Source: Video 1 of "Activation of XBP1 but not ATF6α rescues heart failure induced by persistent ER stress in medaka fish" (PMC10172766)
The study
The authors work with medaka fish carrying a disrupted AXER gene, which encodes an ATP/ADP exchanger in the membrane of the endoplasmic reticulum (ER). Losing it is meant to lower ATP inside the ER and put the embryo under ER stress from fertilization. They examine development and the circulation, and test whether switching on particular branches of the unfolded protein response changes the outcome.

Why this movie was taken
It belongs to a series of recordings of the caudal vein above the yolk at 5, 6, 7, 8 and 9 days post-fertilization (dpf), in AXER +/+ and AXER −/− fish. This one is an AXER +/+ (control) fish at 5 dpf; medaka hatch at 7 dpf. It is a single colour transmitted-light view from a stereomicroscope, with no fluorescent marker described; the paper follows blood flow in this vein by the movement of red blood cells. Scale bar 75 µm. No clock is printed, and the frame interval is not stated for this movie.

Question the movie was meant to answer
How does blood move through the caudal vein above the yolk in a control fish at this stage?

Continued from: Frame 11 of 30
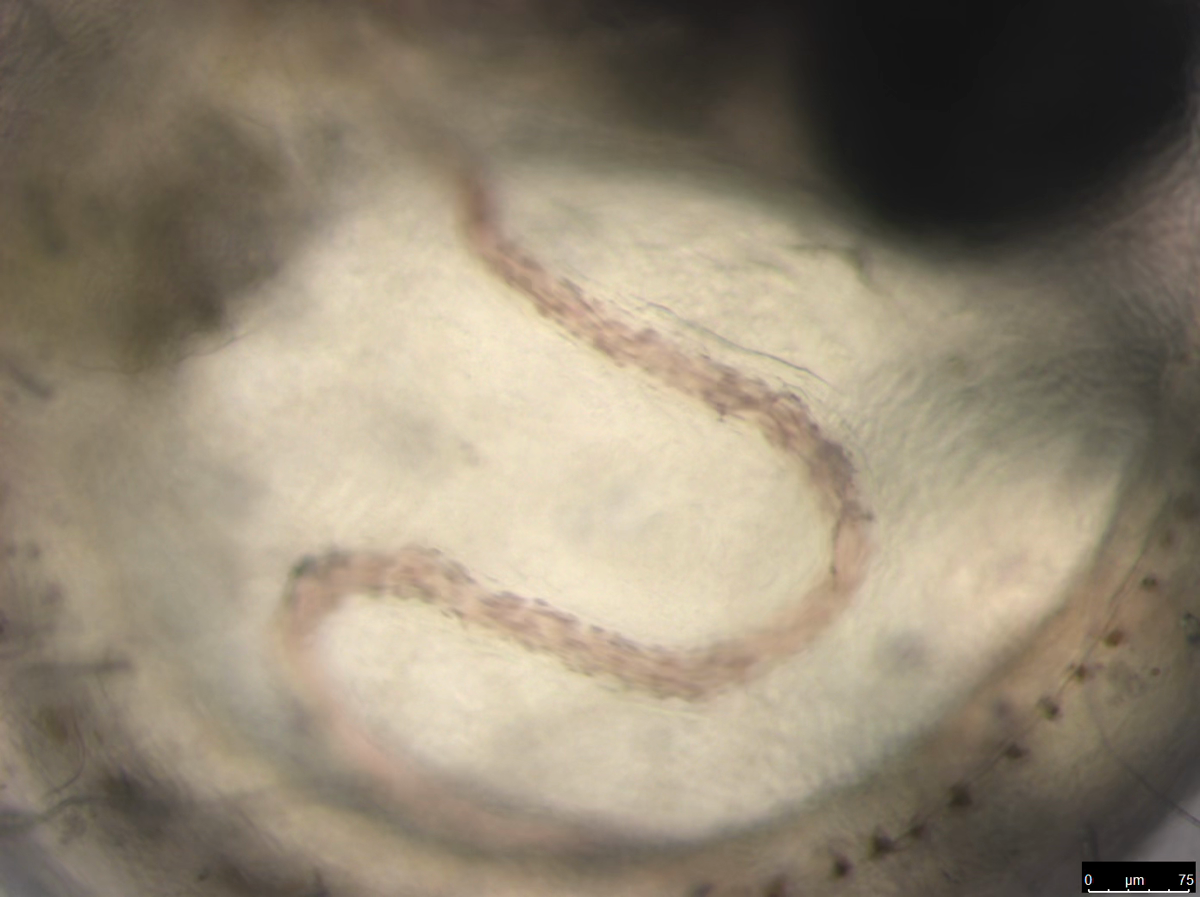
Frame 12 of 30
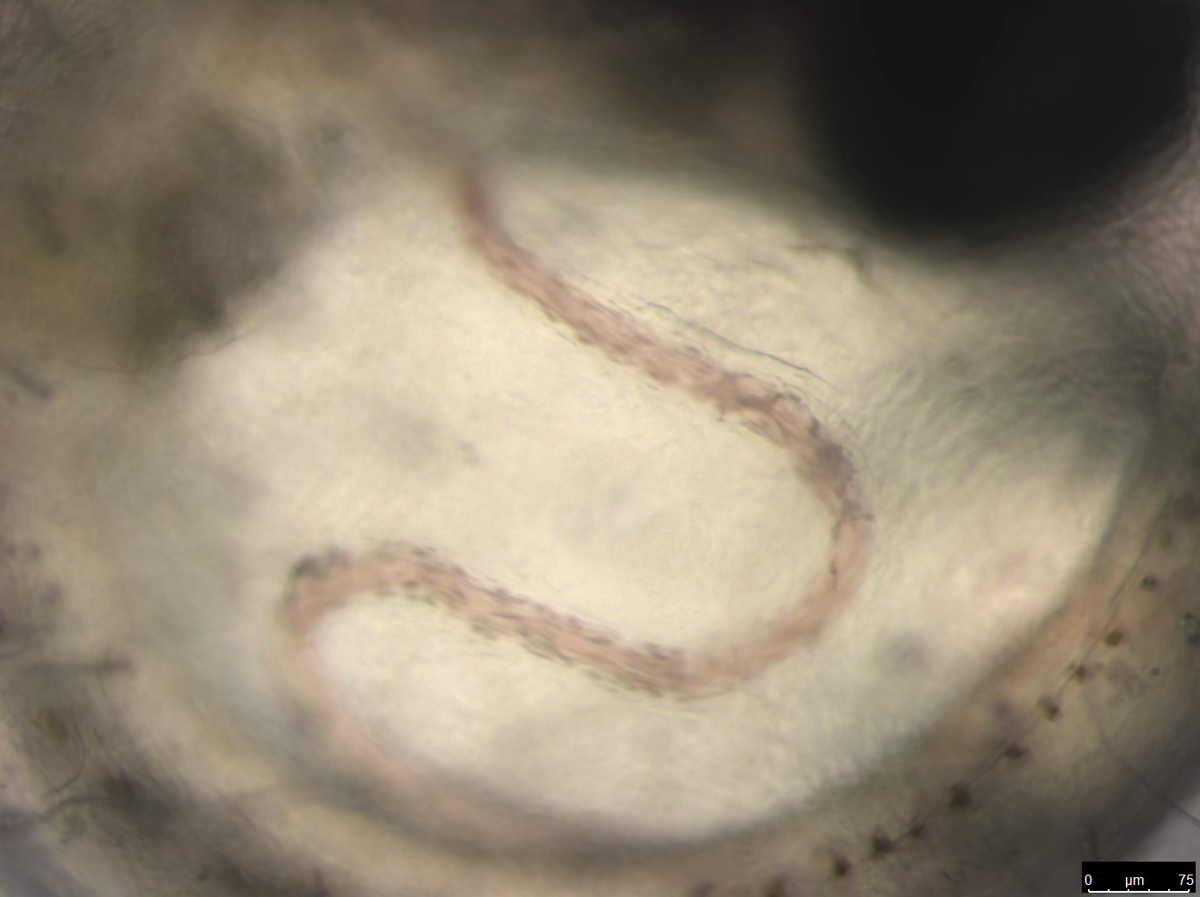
The red cells have passed through the slowest part of the cycle and are probably picking up speed. The core covered only about 54 µm in this interval, yet the upper limb's grainy erythrocytes have merged into a smoother band with streaks along the vessel, as faster movement during this exposure would produce. The lower limb's core smooths too, so both limbs change together, as one tube carrying the same flow should. The fixed spur stays sharp, so loss of focus or movement of the embryo is unlikely.

Along both edges of the lower limb, erythrocytes remain short and distinct beside the smooth core. They moved about 33 µm, so flow is still slower near the endothelium than in the centre, although cell overlap could also smooth the core.

This slow interval again comes about four frames after the last one, at frame 8, which suits flow modulated by the heartbeat. The column stays full and equally wide.

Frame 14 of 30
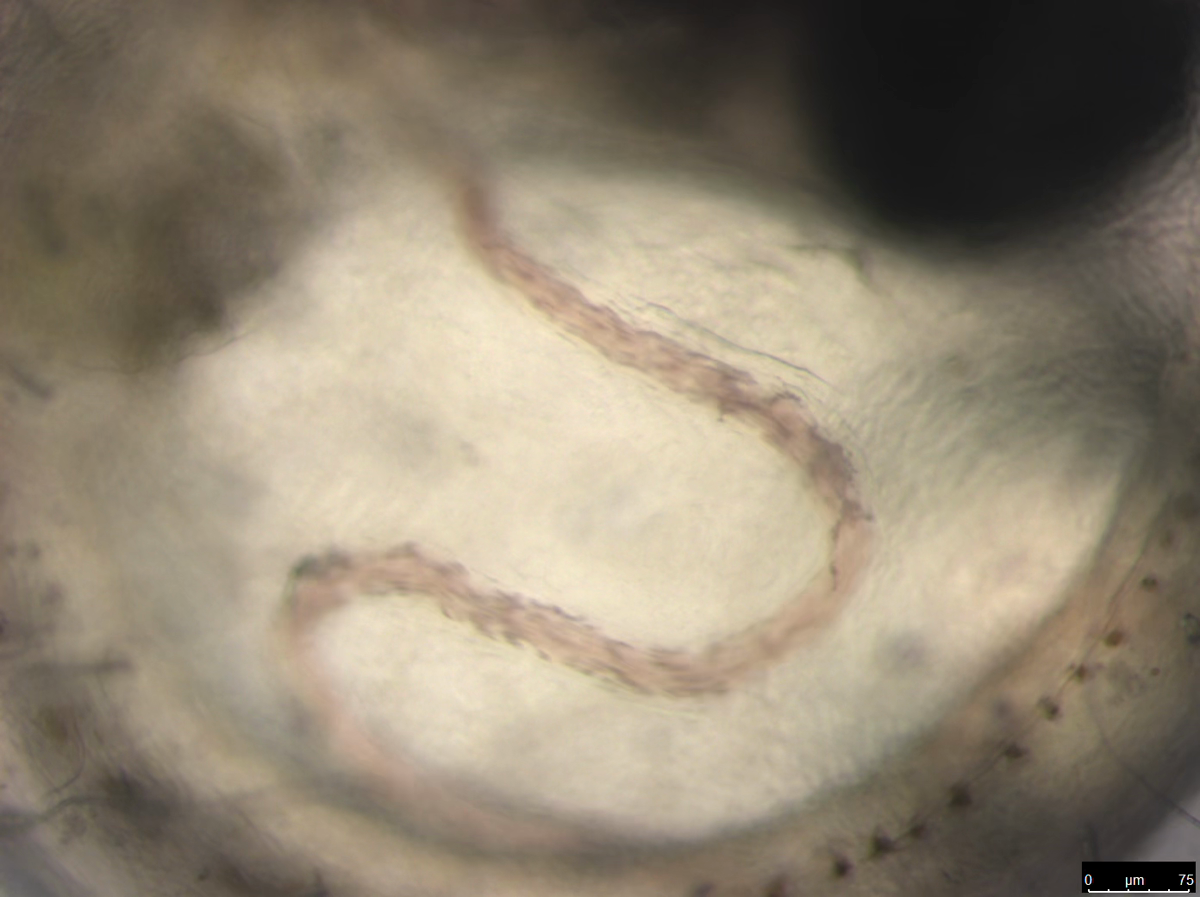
Red cells stream fast through the vein in both intervals here, with the core covering about 73 and then about 69 µm per frame. This is the fourth fast phase, again about four frames after the last, so the heartbeat-driven rhythm holds. The erythrocytes in both limbs first remain blended into smooth bands. They then become easier to see as separate cells, including some within the core of the upper limb, so the speed has probably begun to ease by the last frame. Streaks along the vessel persist, so the slowing is only partial.

Cells beside the wall advance by about 36 to 50 µm per frame, less than the core but more than in the slow interval before, so the whole width of the stream takes part in the surge. The marginal cells of the lower limb are again replaced while the spur on the upper limb's wall stays put. The column remains full and equally wide, without a visible stall.

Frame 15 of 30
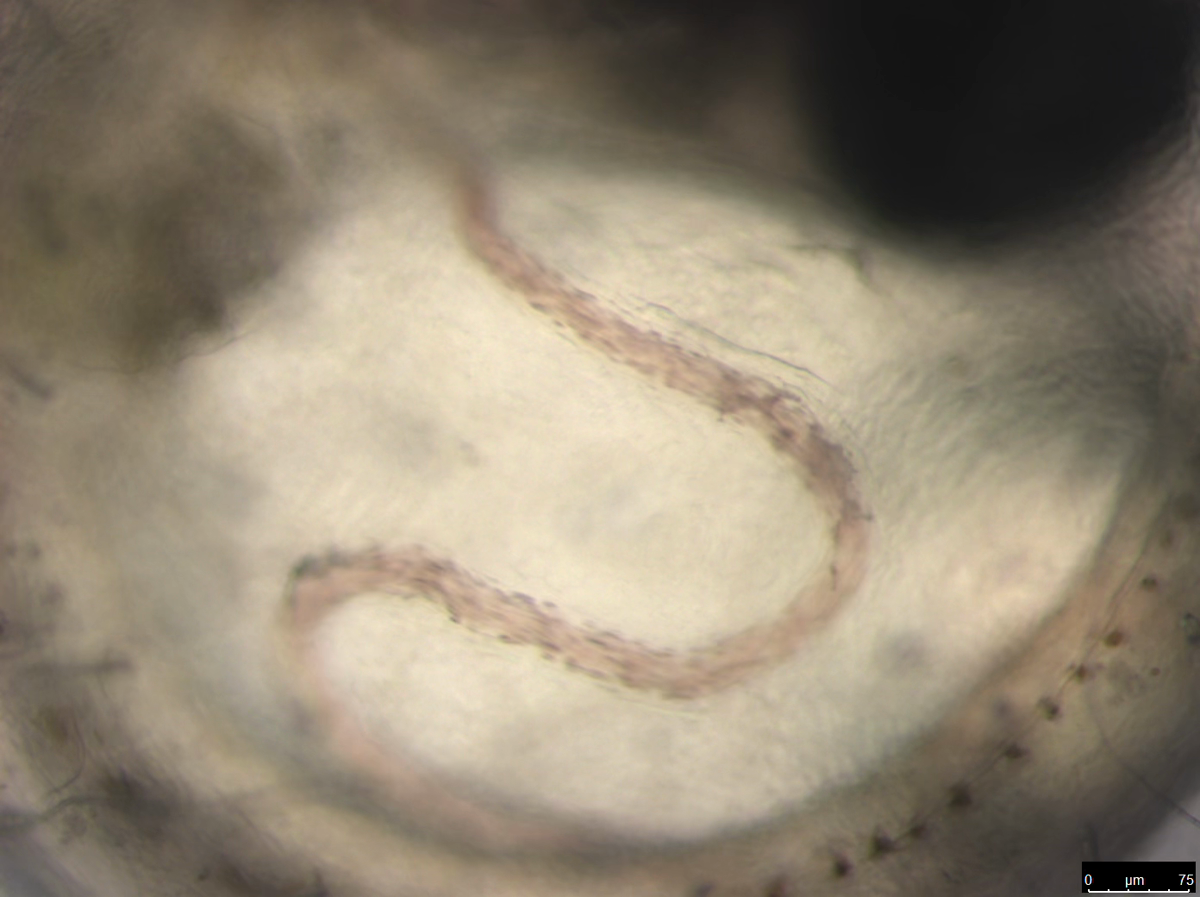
The red cells have slowed, with the core covering about 57 µm in this interval after about 69 µm in the one before. In the lower limb, erythrocytes that blurred into ragged streaks along both edges are now short, crisp and separate, while the core keeps some lengthwise streaking. Slower flow near the endothelium and faster flow in the centre explain this, although overlapping cells could still smooth the core.

The upper limb now shows the same arrangement, with single cells strung along its inner edge, some set slightly apart from the main column. Finding them in both limbs modestly supports a cell-poor plasma layer beside the wall, though cells outside the focal plane remain an alternative. These marginal cells still advance by about 32 to 36 µm while the wall spur stays fixed, so they are being carried along rather than adhering. The column remains full and equally wide.

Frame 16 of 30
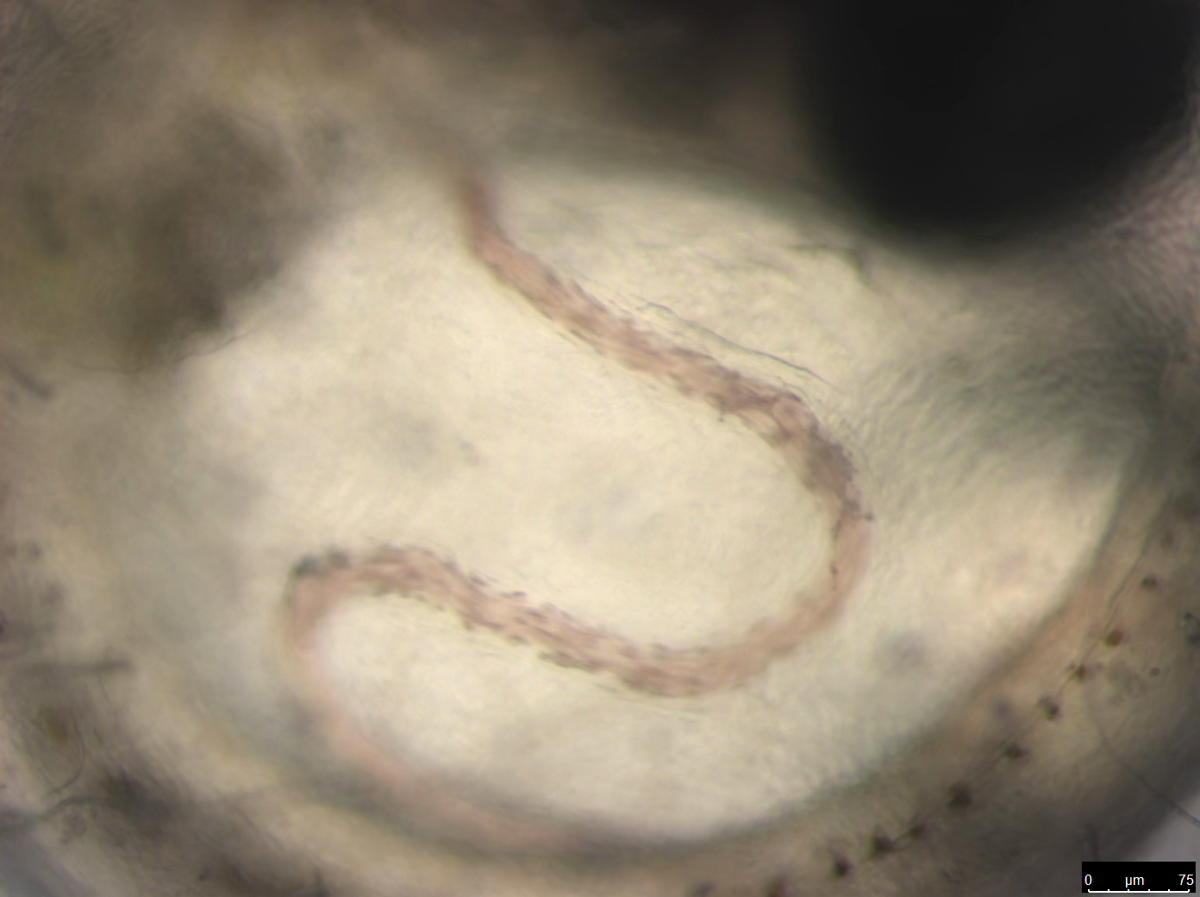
The red cells have gone through another slow interval and are probably accelerating by its end. The core covered only about 54 µm, close to the earlier minima before frames 4, 8 and 12, so the four-frame rhythm continues. Yet in both limbs the grainy erythrocytes of the previous frame blend into smoother lengthwise streaks, and along the edges of the lower limb the short, crisp cells give way to longer, softer marks. That blur suggests the next surge has begun, near the endothelium as well as in the core, as expected if one pressure change drives the whole stream. The wall spur stays sharp and fixed, so movement of the embryo is an unlikely cause.

Just past the spur, on the inner side of the upper bend, a small pale area outlined by dark lines shows beside the dense cells. The same outline has been in place since the first frame, so it is a fixed feature, probably branched pigment-cell processes lying over the vessel, rather than a gap in the blood. The column continues beneath or around it, so nothing suggests a blockage.

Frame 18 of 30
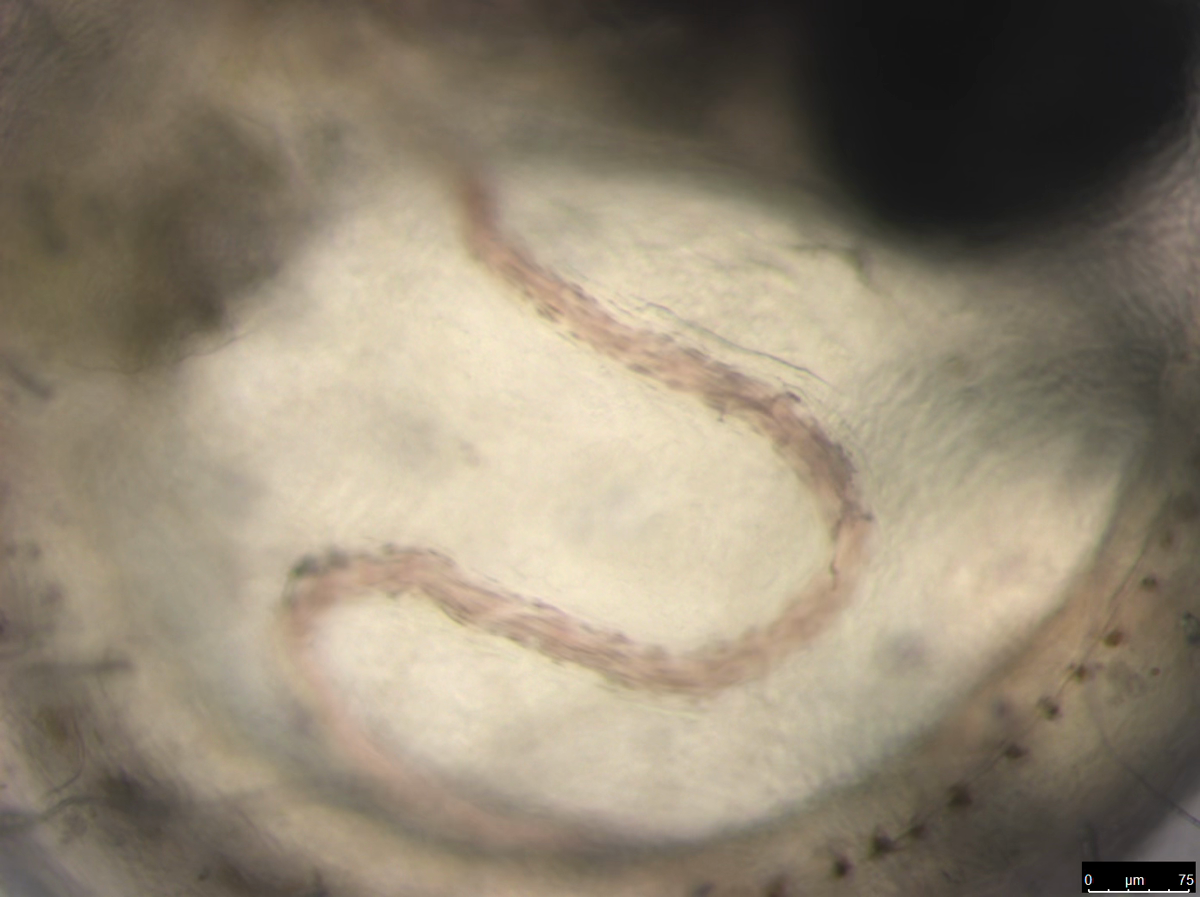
Fast flow lasted through both intervals, with the core covering about 71 and then about 69 µm per frame in the two limbs alike. The erythrocytes first blend into smoother bands in both limbs, with fewer separate cells at the edges. Now short, distinct cells line both margins of the upper limb around a still-streaked core, as slower flow beside the endothelium would produce, so speed may be starting to ease. The lower limb instead keeps long streaks through its core, with a pale lengthwise gap between them, perhaps plasma separating neighbouring files of cells.

The two limbs look different although their cells moved equally far. Cell packing and focal depth therefore also shape the texture, which is an imperfect gauge of speed. This surge again follows the last by about four frames, in line with a heartbeat.

The pale, outlined area on the inner side of the upper bend is partly hidden by dense cells but stays in place, as a fixed feature would. The wall spur stays fixed and the column full.

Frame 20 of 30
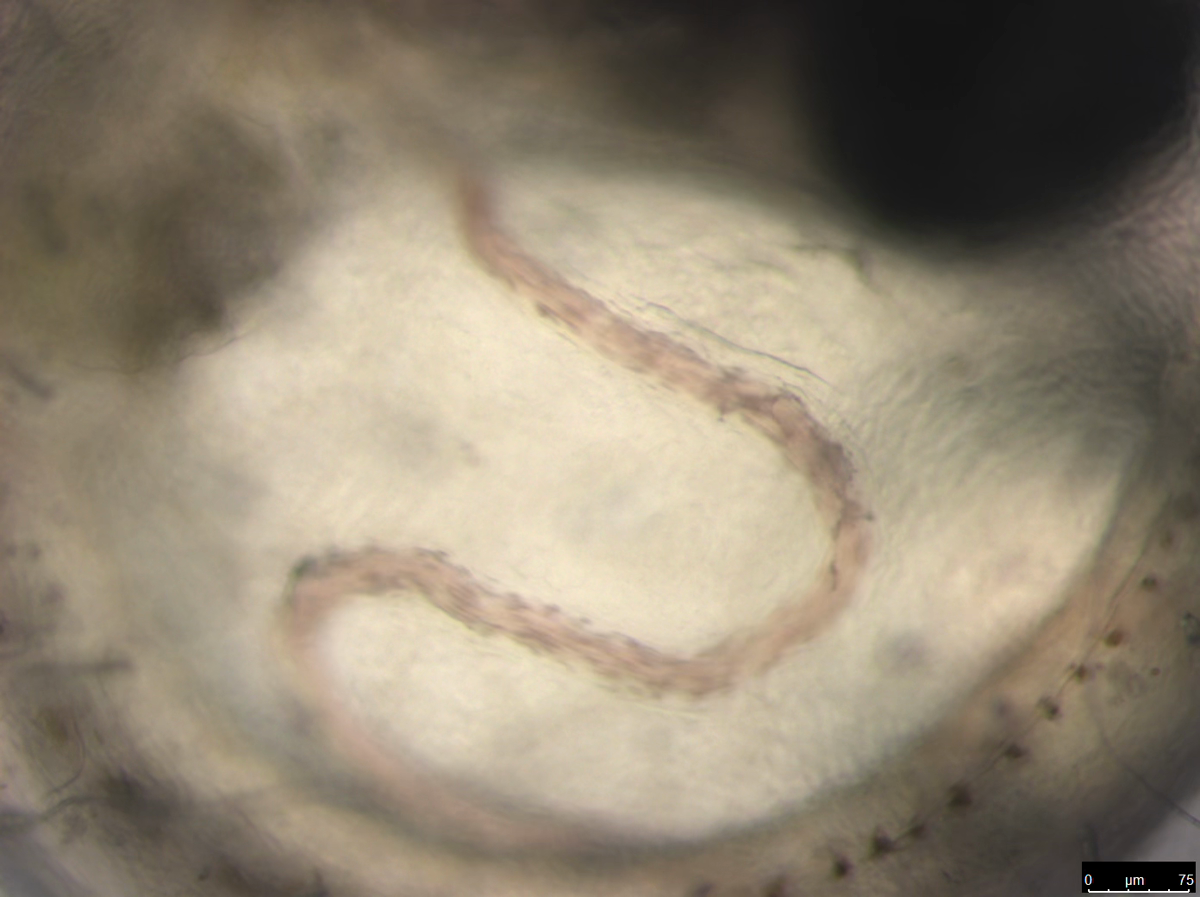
The red cells slowed through both intervals, with the core covering about 56 and then about 57 µm per frame, and are probably speeding up by the last frame. At frame 19 short, separate erythrocytes show across much of both limbs, including the lower limb, whose long streaks had disagreed with the upper limb at frame 18. Now the upper limb is a smooth band with few distinct cells, and the core of the lower limb blends into lengthwise streaks. That blur fits the start of the next surge, due about now in the four-frame rhythm, although cell packing could contribute.

Along the inner edge of the lower limb, short cells persist in new positions beside that smoother core. The marginal cells advance by about 31 to 37 µm per frame, slower than the core because of drag at the endothelium, and their movement argues against adhesion to the wall. The wall spur stays sharp and the vein full and equally wide, so nothing suggests narrowing or a stall.

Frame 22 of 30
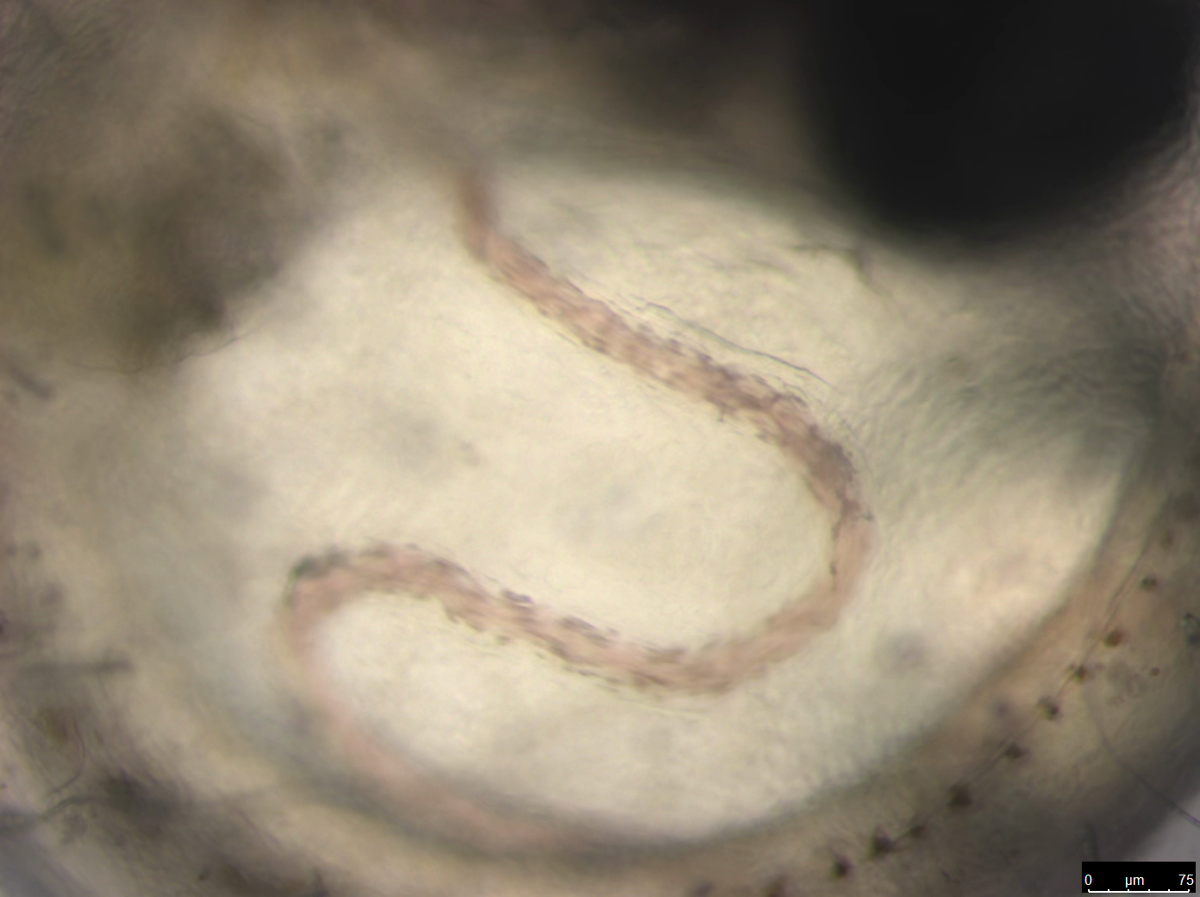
The red cells surged and have now eased, with the core covering about 75 µm and then about 65 µm per frame. Erythrocytes in both limbs first stay blended into lengthwise streaks. Short, distinct cells then reappear along both margins of the upper limb and the inner margin of the lower limb, around cores that remain partly streaked. Both limbs change together, and the surge comes about four frames after the last, as expected of one tube carrying a heartbeat-modulated stream.

On the inner edge of the lower limb, several erythrocytes now sit in small groups with pale gaps between them. Cells there advance by about 30 to 50 µm per frame and the groups were not in these places a frame earlier, so they are probably cells carried together in the slower, plasma-rich layer rather than a clump fixed to the endothelium. The wall spur holds its place, and the vein stays full and equally wide, with no sign of a stall.

